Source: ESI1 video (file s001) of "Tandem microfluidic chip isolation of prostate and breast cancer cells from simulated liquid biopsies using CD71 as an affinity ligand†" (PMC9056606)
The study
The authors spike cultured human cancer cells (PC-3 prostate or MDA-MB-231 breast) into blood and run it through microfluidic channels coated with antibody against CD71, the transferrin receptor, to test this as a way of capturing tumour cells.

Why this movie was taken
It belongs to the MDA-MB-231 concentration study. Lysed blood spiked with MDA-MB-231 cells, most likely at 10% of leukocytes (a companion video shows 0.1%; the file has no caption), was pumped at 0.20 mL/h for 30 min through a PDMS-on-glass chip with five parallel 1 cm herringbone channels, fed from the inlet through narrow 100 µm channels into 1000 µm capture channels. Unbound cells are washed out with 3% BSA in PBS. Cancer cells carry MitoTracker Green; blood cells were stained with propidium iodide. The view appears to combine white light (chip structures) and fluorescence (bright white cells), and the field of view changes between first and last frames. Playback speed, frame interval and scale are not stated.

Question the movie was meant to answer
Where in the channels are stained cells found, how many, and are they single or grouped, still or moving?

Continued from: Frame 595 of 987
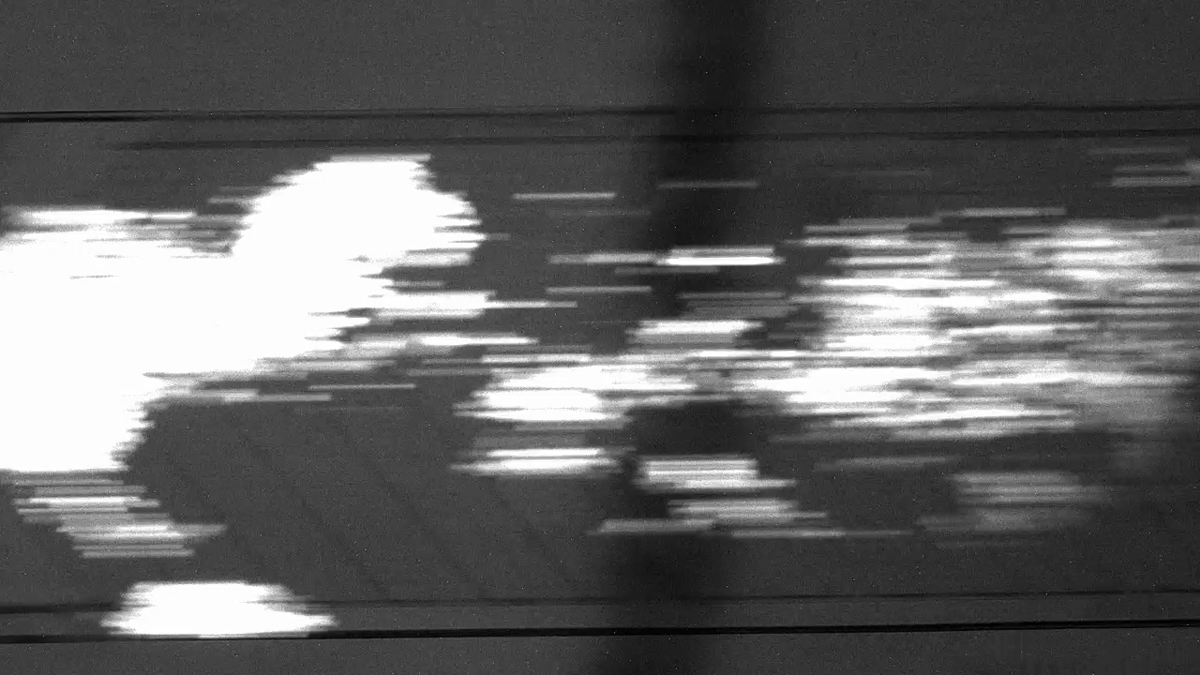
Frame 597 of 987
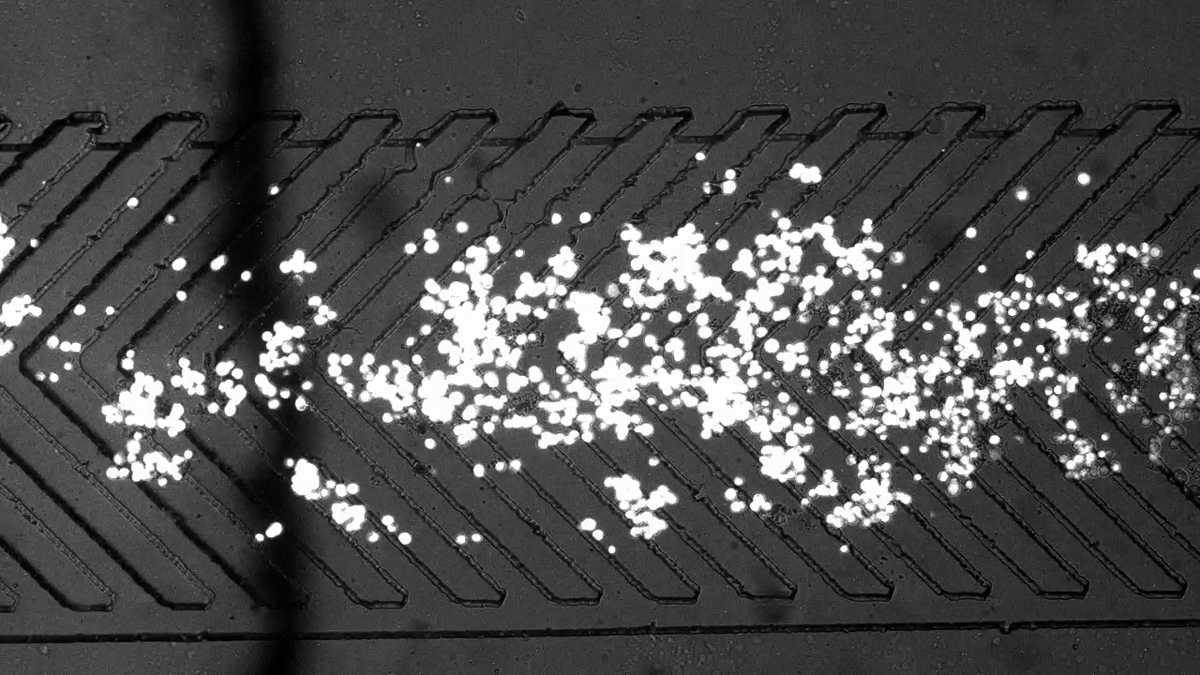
The central channel holds its largest loose crowd several grooves beyond the mouth, with well over five hundred round cells retained along the midline; stage travel brought them into view. They form branching clusters separated by bare floor, with singles and pairs between. Such an open network argues against a jammed plug and fits cells landing on the floor, probably some through CD71, then snagging later arrivals.

Below the midline, compact clumps recur across successive grooves, while the matching upper side has mostly singles. Symmetric stirring should load both sides alike, so slightly asymmetric grooves, flow or settling probably biased delivery.

Farther downstream the stained cells look smaller and dimmer, but they lie toward the field edge, where the second group looked equally dim until it moved inward. Their apparent size therefore does not mark them as leukocytes or weakly stained cells. Dark granules among them suggest passive retention of blood material alongside antibody capture.

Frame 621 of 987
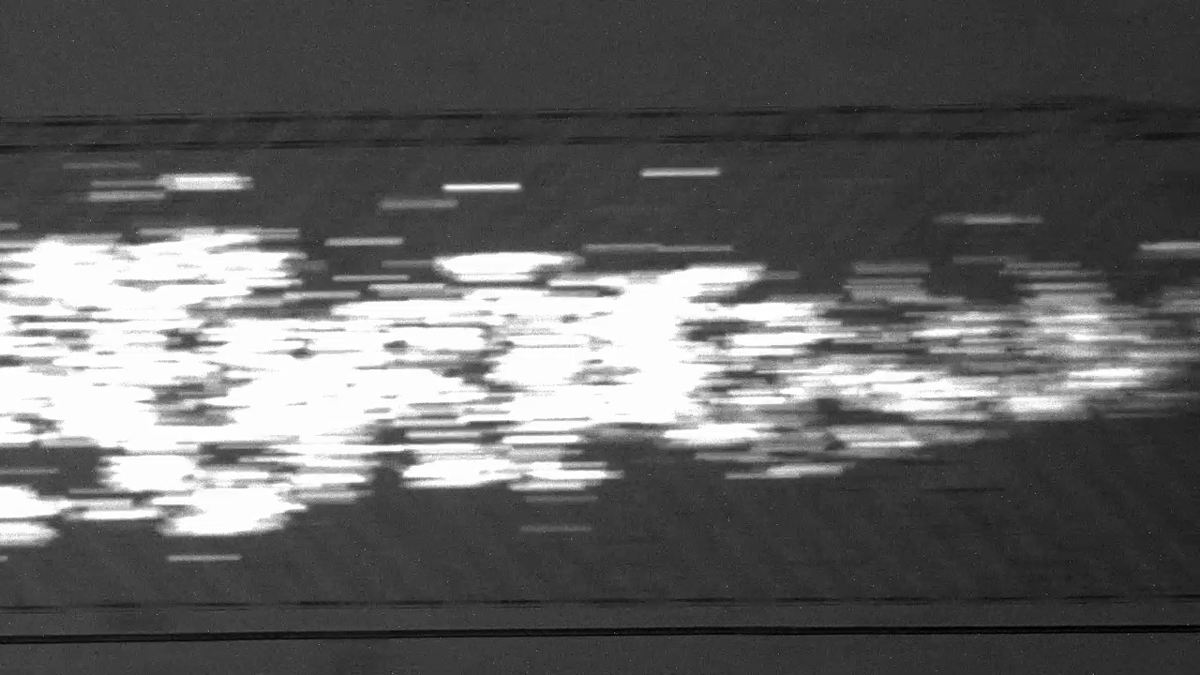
The retained cells stay fixed through two stage pauses: singles, branching clusters and the clumps below the midline keep their places relative to the grooves. Even in the final streaked view, lone cells above the midline keep their earlier spacing, so this is stage travel, and the apparent fusion of clusters is smear. The cells are stably held, though this cannot tell CD71 bonds from settling if flow in this crowded branch is weak.

The downstream cells that looked small and dim look round and bright once they move in from the field edge, while new cells at that edge look small and dim. Edge imaging therefore explains the difference, and gives no sign of a separate, weakly stained population.

The crowd continues downstream but appears to narrow toward the midline, and the clumps below it become scarcer. The grooves probably still bring cells to the apices there, while fewer reach the flanks. Dark granules persist among the cells, so passive trapping remains possible.

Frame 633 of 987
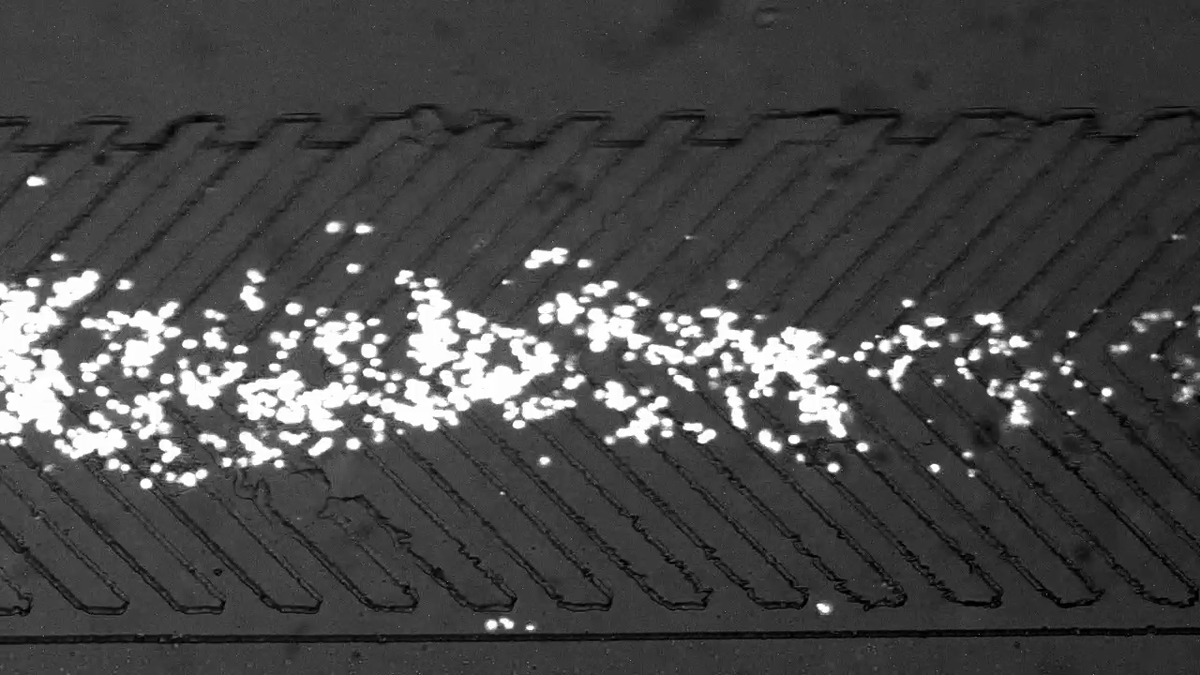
The central channel now shows its retained cells thinning out downstream, as expected if CD71-rich cells are removed from the flow as they bind. Through the stage pause every cell I can follow kept its place. Once travel resumed, the branching crowd gave way to a band of small clusters and singles, then to sparse cells around the last visible apices. The slight sideways stretching of cells is residual stage motion, not spreading.

The narrowing I suspected is real: the band hugs the midline while both flanks are nearly bare. Depletion explains falling numbers but not this focusing, so the grooves probably concentrate delivery at the apices. Cells settling out of slow flow could give a similar gradient without antibody. Dark granules packed among cells at several apices show that unstained material collects there too.

A few cells rest beside the lower side wall, beyond the groove ends, perhaps carried outward along grooves. They keep their place relative to the grooves, so some retention occurs away from the midline.

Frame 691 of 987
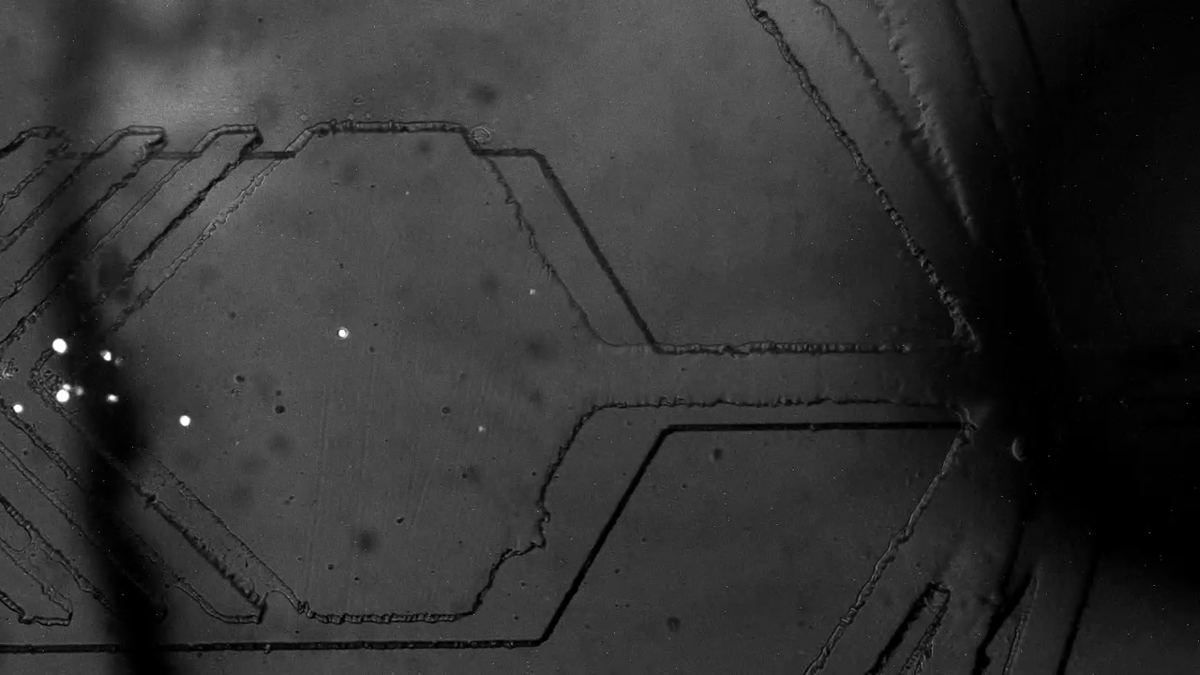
The central channel retains progressively fewer cells toward its outlet, consistent with CD71-rich cells being depleted upstream. The decline is patchy, though: beyond the sparse apices I took as the end of the crowd, another dense midline group appears, then smaller clumps, and only a handful of singles remain in the last grooves. Cells keep their places relative to the channel as the stage travels.

The groove-free chamber beyond holds two distinct round cells plus fainter specks, and none are evident in the narrow outlet. Because this broad chamber should also allow settling, its nearly bare floor favours groove-assisted delivery over settling alone, although upstream depletion and washing could also explain it.

Around the downstream apices, dark granules accumulate beside the stained cells, so passive trapping persists. A bright disc nearly half the channel wide, fixed relative to the grooves, is far too large to be a cell; it is probably a fluorescent droplet, bubble or out-of-focus contaminant, and it hides any cells there.

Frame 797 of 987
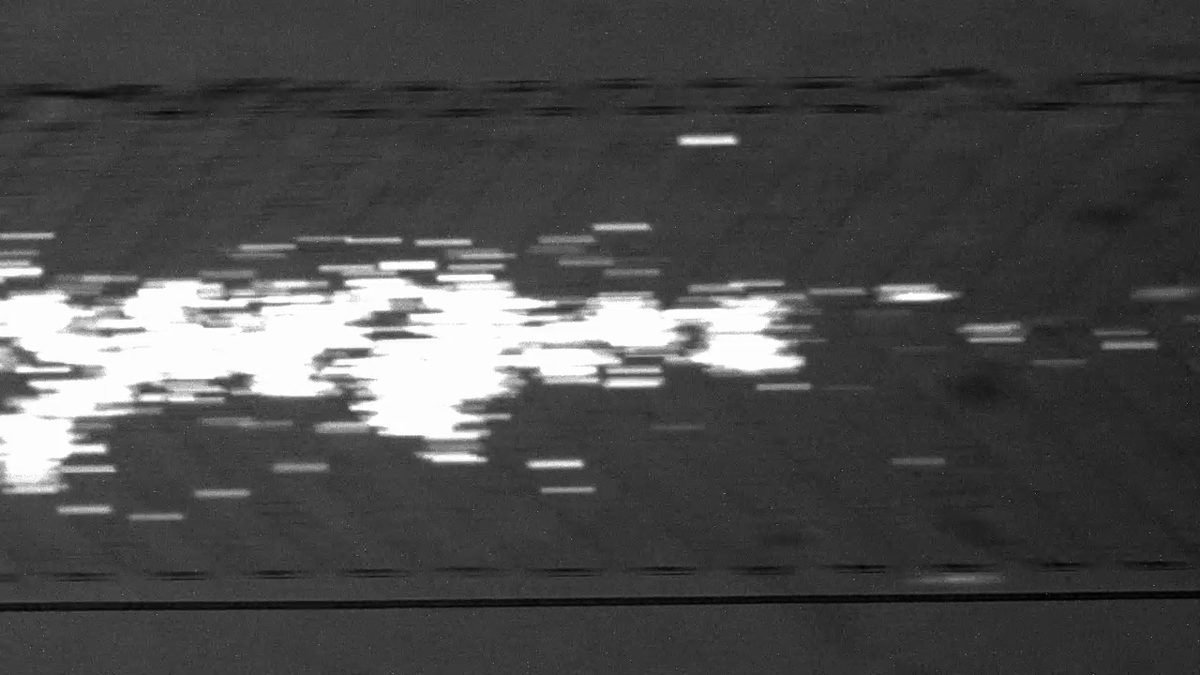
One stained cell is travelling in the flow while its neighbours are held. In the next channel below the centre, it parts from the cells at the last apices, crosses the bare outlet chamber on a nearly straight course at about 23 µm per frame, taking the channel as 1000 µm wide, and speeds up to about 40 µm per frame as the chamber narrows to the outlet. The stage is nearly still for much of this, so fluid is moving here. The cells at the apices, and two resting by the chamber's lower wall, keep their places, so they are held against a real current, though not necessarily by CD71. The traveller may have detached upstream or may never have bound.

About ten bright objects, probably stained cells, lie at the outlet port, so the nearly bare outlets I described did not mean that nothing escaped. This channel retains several dozen cells around its final apices, more than the others, so depletion was less complete. Upstream, midline clusters grow into a dense crowd spreading below the midline; its present solidity and streaks come from stage travel.

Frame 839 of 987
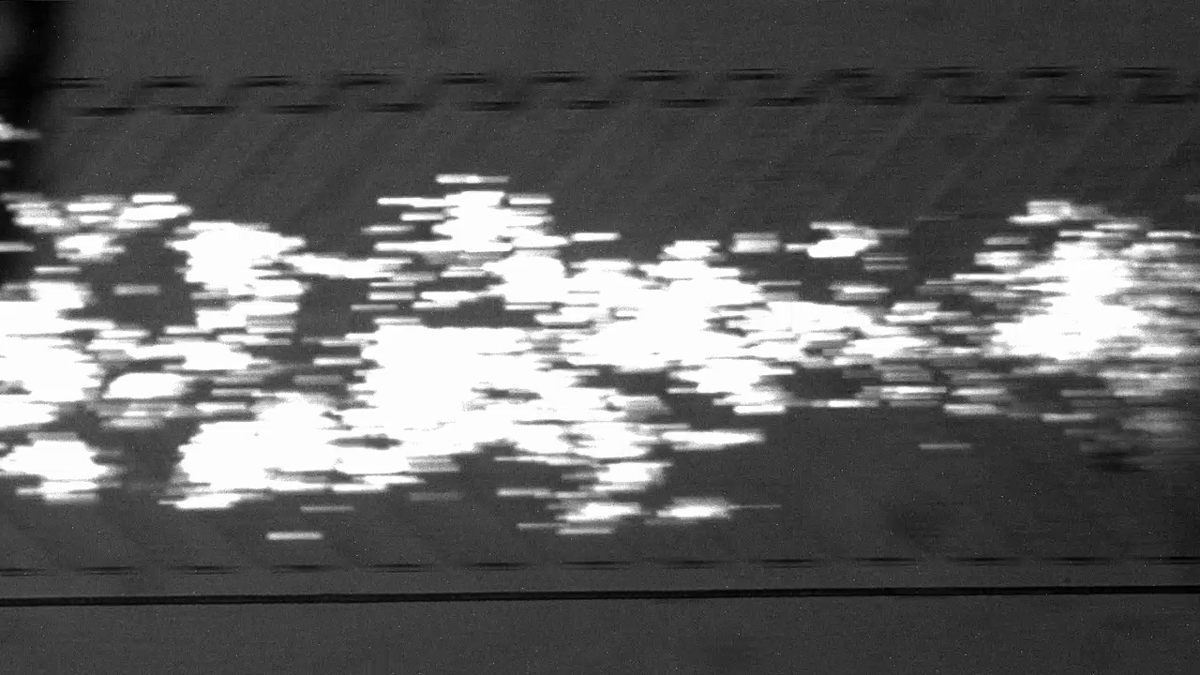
This channel below the centre retains many more cells toward its entrance, as expected if CD71-rich cells bind early and fewer are left to bind downstream. Followed upstream, the narrow midline band gives way to a dense central crowd and then to broad, branching clusters totalling many hundreds of cells. During near-standstills these clusters resolve into round, separate cells with gaps between them, and they keep their arrangement relative to the grooves, so the present streaks and solid patches are stage travel.

Upstream, the cells split into a smaller group above the midline and a heavier one below, with partly bare floor between. The lower-side bias noted in the central channel therefore recurs, which suggests a shared cause such as flow or a slight tilt, rather than chance snagging. Dark granules sit among the cells below the midline, so passive trapping remains possible.

A dark body enters across the upper wall. Unlike the confined pockets, it extends outside the channel, so trapped air is uncertain, and it may hide cells.

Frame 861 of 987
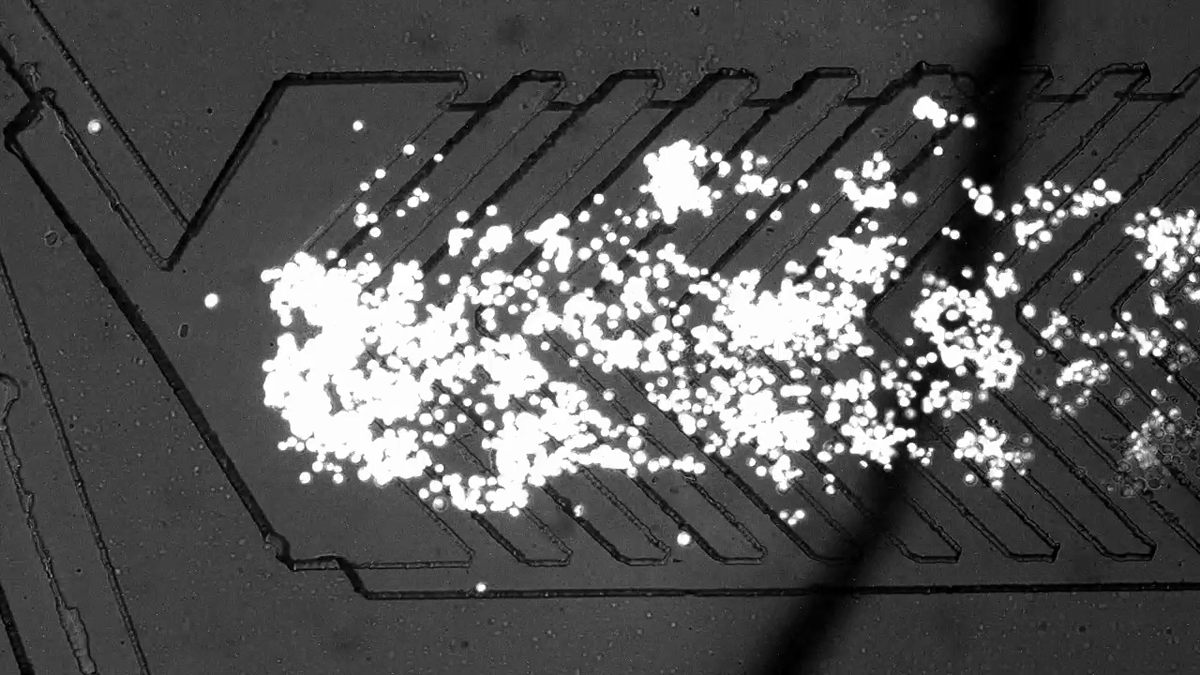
The channel below the centre holds its densest crowd at its entrance, completing the upstream-rich gradient expected if CD71-rich cells bind early. Many hundreds of round stained cells are packed behind a blunt, concave front near the first grooves, with small gaps between them. Upstream, the widening floor holds only a lone cell just ahead of the front and another under the upper wall, and the visible feeder holds one more. The fluid slows in the widening, so this nearly bare floor suggests that slowing alone is not enough here; grooves probably helped bring cells to the wall, though later arrivals snagging on an early cluster could also build such a front.

The crowd again lies mainly below the midline, with singles and compact clumps above. During both stage pauses cells kept their arrangement, and the lone cell kept its distance from the front.

The dark body I thought might hide cells is a curved band crossing several structures; cells shine brightly through it, so it probably lies outside the flow layer, like a fibre.

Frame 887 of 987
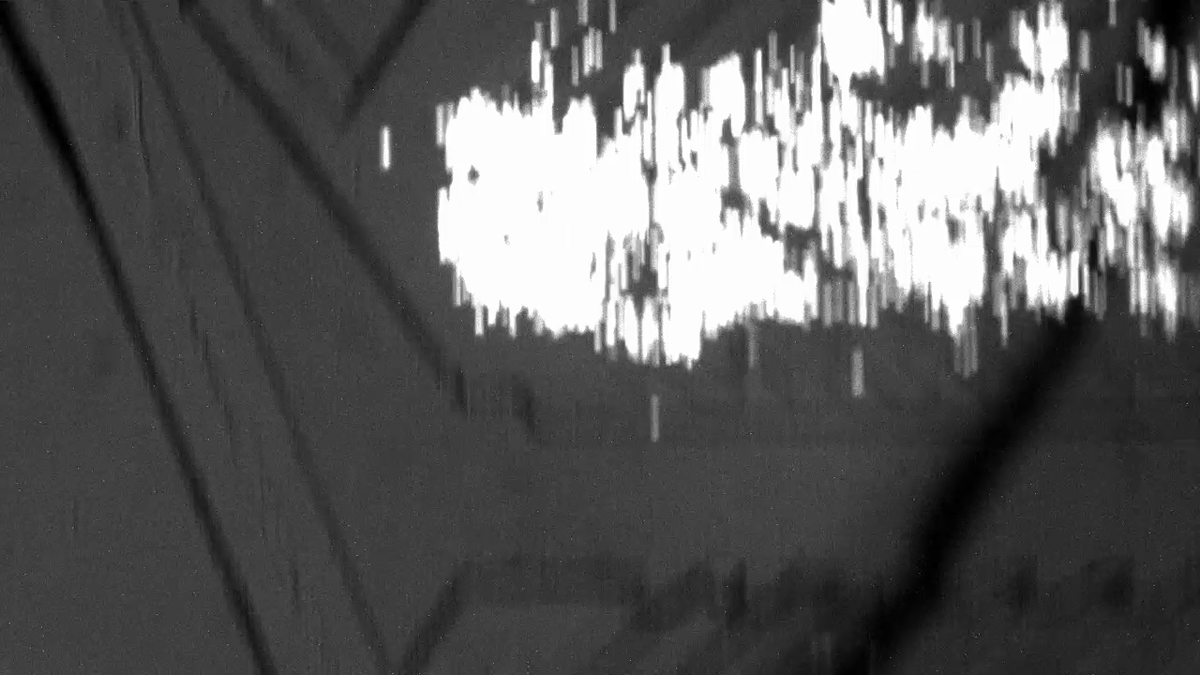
The captured crowd at this entrance stays put. Through the pauses and the short stage shift between them, the lone cell in the widening keeps its distance from the front, and no cell visibly arrives, rolls or detaches. The final vertical streaks are stage travel toward the outermost lower channel, so the crowd has not fused. Stable holding fits CD71 bonds, though very weak flow would look the same.

Above the midline, several single cells line the edge of the first groove. This suggests that the groove edge catches cells directly, either by bringing them against the antibody-coated wall or by mechanically trapping them.

Before the travel, smaller bright cells sat among larger ones near the middle of the field, where edge imaging is a poor explanation. Some may be leukocytes, but size alone cannot identify them.

The next channel's entrance is just coming into view. No stained cells are evident in the visible part, but blur and limited coverage make it too early to call it empty.

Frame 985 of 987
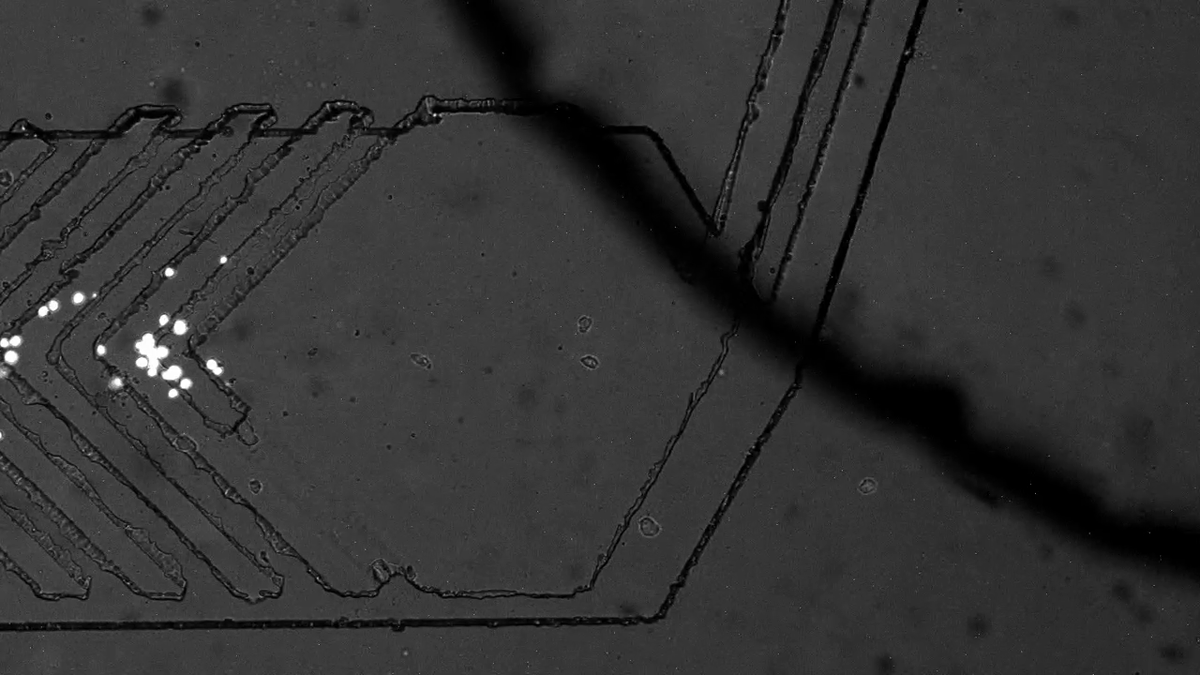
The outermost lower channel has retained far fewer cells than its neighbour, and its cells do not follow the upstream-rich pattern. Its entrance, which I could not call empty, holds one cell at the feeder mouth and scattered singles and pairs in the first grooves. Farther on, midline clusters become denser, and roughly fifteen to twenty cells still gather around the last full apex. CD71-rich cells binding early cannot alone explain this; this channel probably received fewer cells, which needed several grooves of stirring before they lodged.

Stained cells stop abruptly where the grooves end, leaving the outlet chamber without any evident. Because plenty lie just upstream, depletion explains this poorly; groove-assisted delivery, or shelter from the wash, fits better. They hug the midline without a clear lower-side bias, which weakens a shared chip tilt.

Pale rings lie both in the chamber and outside the channel, so they are not evidence of retained blood material. Streaking during travel is stage motion; stable retention remains clear, but CD71 binding remains unproven.

